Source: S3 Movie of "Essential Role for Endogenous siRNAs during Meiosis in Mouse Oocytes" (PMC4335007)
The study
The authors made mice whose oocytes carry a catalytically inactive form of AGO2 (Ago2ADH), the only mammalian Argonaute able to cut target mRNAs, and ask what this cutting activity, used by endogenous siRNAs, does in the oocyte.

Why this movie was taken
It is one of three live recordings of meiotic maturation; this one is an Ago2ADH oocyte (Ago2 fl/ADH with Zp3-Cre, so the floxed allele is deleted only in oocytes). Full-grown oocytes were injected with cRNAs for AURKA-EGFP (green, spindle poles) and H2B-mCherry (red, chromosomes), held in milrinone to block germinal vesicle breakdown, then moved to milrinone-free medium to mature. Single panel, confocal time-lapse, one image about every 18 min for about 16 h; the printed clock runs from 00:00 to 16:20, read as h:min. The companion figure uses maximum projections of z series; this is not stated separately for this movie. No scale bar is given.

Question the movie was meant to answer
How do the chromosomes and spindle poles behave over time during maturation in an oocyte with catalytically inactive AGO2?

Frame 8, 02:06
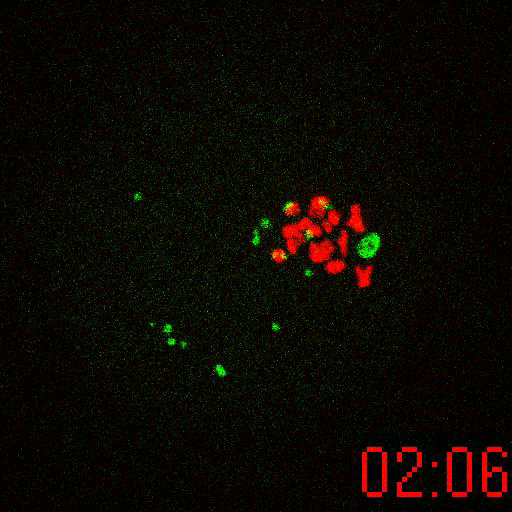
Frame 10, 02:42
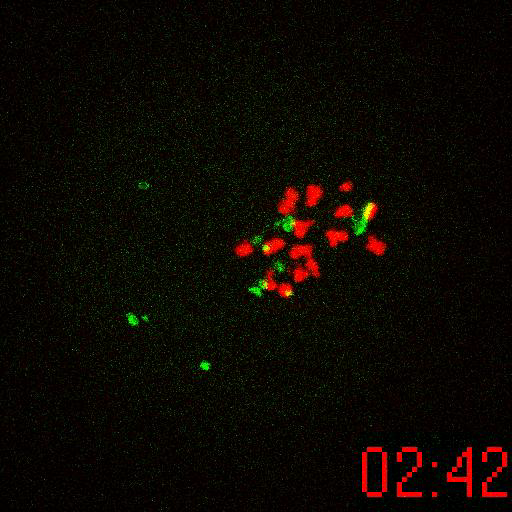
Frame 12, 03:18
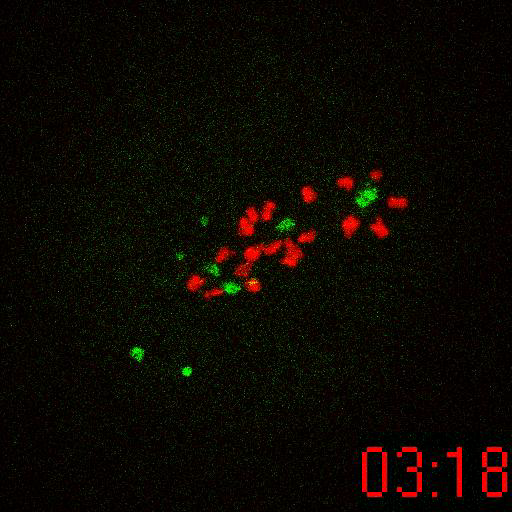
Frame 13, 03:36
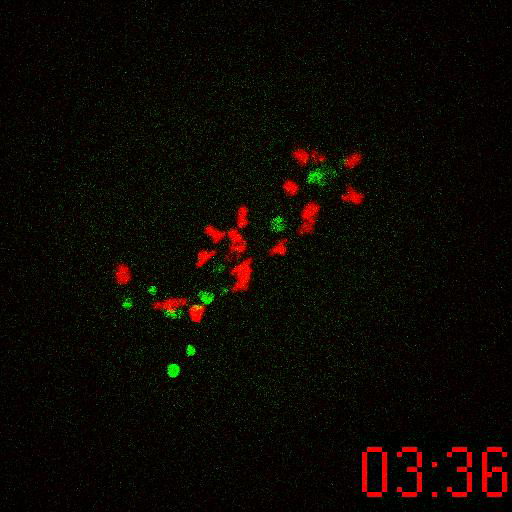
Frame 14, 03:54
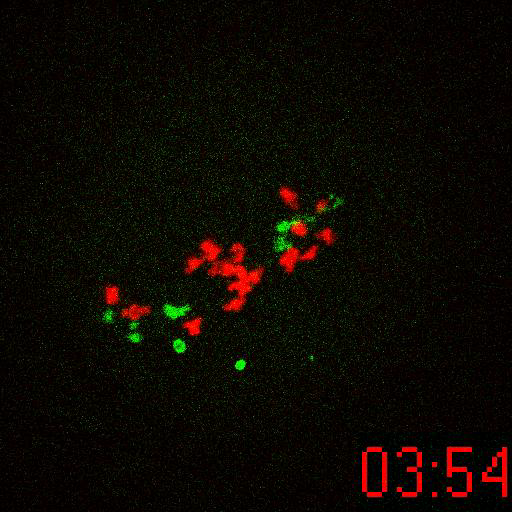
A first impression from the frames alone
The early over-stretched array extends toward a distant, one-sided group of cytoplasmic MTOCs. Frames show one dominant perinuclear body and, from 01:12, scattered foci almost all in the opposite part of the cytoplasm. These foci become fewer and brighter between 01:48 and 03:36, as if merging before they reach the spindle. Between 02:42 and 03:36 the bivalents string out along roughly the line joining the large body to that group, and the far end then becomes the second pole. Established knowledge: cytoplasmic MTOCs can contribute to spindle poles in mouse oocytes, and excess sliding can over-lengthen early spindles. Inference: the stretch may come partly from geometry. With little perinuclear MTOC material on the far side, microtubules or chromosomes may be captured by remote MTOCs, which pull the array out. The notes mainly propose excess motor sliding. Caution: the step from 03:54 to 04:20, when the outlying foci vanish, lasts 26 min rather than 18, so a depth or position change could mimic capture.

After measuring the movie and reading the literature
Stretched egg spindle and its distant foci
In this one mutant mouse egg the chromosomes string out roughly toward a few distant spindle-building foci, but pole-building material already lies beside the chromosomes on that side and most of the stretching comes before a distant focus reaches them, while the one normal egg filmed has one-sided foci and does not stretch, so the foci's position alone is not enough to explain it.

A mouse oocyte has no centrioles; its first spindle is built from many MTOCs, some near the nucleus and others in the cytoplasm. The first reader proposed that in this AGO2-inactive oocyte the chromosomes string out because the outlying MTOCs lay on one side and pulled. No perturbation or microtubule image exists here, so any cause remains untested.

The visible events are mostly real, in one oocyte. A large AURKA body sits at the chromosome edge and most cytoplasmic foci lie across the cell (7/10 at 01:12, 7/7 at 02:06). From 02:06 to 03:36 the foci fall from seven to one while summed signal goes only from 50k to 31k, which fits merging. The array grows from 107 to 267 px, with an axis 4-19 degrees from the body-to-foci line, and its net extension is toward the foci. A random axis would agree as well about one time in seven.

Three results count against geometry as the main cause. MTOC pieces already lay among the chromosomes on the foci side: 91k at 02:42, more than the big body (60k) or all distant foci (39k). Of the lengthening, 77% is done by 03:18, when the nearest focus is still 27 px from chromosomes and the bright ones 75-82 px. The one control has far-side foci and off-centre chromosomes yet stays within 128 px, although its foci are fainter early on and its perinuclear MTOCs better spread.

The other mutant is mixed. It stretches to 271 px at both ends, with an axis 25-49 degrees off its remote foci. But lengthening begins in the same interval in which a large remote body arrives, and that end extends more (112 against 60 px). So the order-of-events argument holds in one of two mutants, and a directional bias from remote MTOCs stays possible. An off-centre start, leaving room on one side, would give the same direction.

I favour, at about 55%, an over-elongation arising mainly within the chromosome-MTOC mass. The nearest paper opened shows that excess kinesin-14 HSET gives very long early spindles, up to 54 um, with chromosomes scattered pole to pole, later shortening. Recruitment of cytoplasmic MTOCs is already described. The source paper reports scatter and a long spindle, mechanism unknown.

What is left is small: outlying foci are nearly gone by 04:20-04:38 in two of two mutants but six remain at 07:38 in one of one control. Cause and consequence cannot be separated.

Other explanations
R1 First reader's geometry or pull: about 15% as main cause, about 35% as a bias on direction or on which end extends. For: axis within 4-19 deg of the body-to-foci line (1 event), net extension only toward the foci, S2 body arrival coincides with onset. Against: its premise of little far-side perichromosomal MTOC material fails; 1 of 1 control with one-sided foci does not stretch; in S2 the axis is 25-49 deg off and both ends extend.
R2 Off-centre start: the right end is near the cortex (x 397-399 of about 427), leaving room only to the left. Explains one-sided extension and far-side foci together; about 40% for the direction, not the length. Untested.
R3 Unequal or poorly dispersed large MTOCs: one dominant body in each of 2 mutants, three spread bodies in the 1 control. About 25% as contributor. Blocked MTOC fragmentation is known to give monopolar then asymmetric spindles, not over-long arrays in the passages read. May be individual variation.
R4 Artefact (depth, rotation, time gap): unlikely for the stretch (threshold independent, 2 of 2 mutants); plausible for the fate of the last foci.

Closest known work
Nearest: PMC5797964 (passages opened), HSET excess in mouse oocytes. Same: very long early spindle, chromosomes scattered pole to pole, later shortening, lasting misalignment. Differs: defined motor excess, at NEBD+1h30, no AGO2.
PMC4501430 (passages opened): MTOCs recruited from the cytoplasm merge into spindle MTOCs; KIF11 separates MTOCs; blocked fragmentation gives asymmetric spindles. Differs: no link of remote MTOC position to stretch in the passages read.
PMC4319955 (passages opened): control oocytes keep several cytoplasmic MTOCs away from the poles, as in the control movie.
PMC4335007 (source, opened): scatter and long spindle.
PMC12457643 (not opened, abstract only): KIF11 elongates the early spindle.
Left as new: only the unproven timing difference in outlying foci (2 mutants, 1 control) and the measured relation of stretch to them. Ten searches found no paper on it; literature outside the open collection was not reachable.

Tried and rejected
Axis test: chance about 0.14 for one event, not separable from direction to the oocyte centre. Random-placement null: far-side bias mostly explained by off-centre chromosomes. Order test: passes in the main movie, fails in S2 (arrival and onset coincide). Mass balance for capture: total signal falls, inconclusive. Red and green threshold changes: lengths and ordering unchanged, except the left-side MTOC dip in frame 12 present at all green thresholds. 'Big body' labels after frame 12 jump to merged clusters and are not used as one object's history. One 420 px length (frame 17) was a stray speck, removed by the oocyte mask.

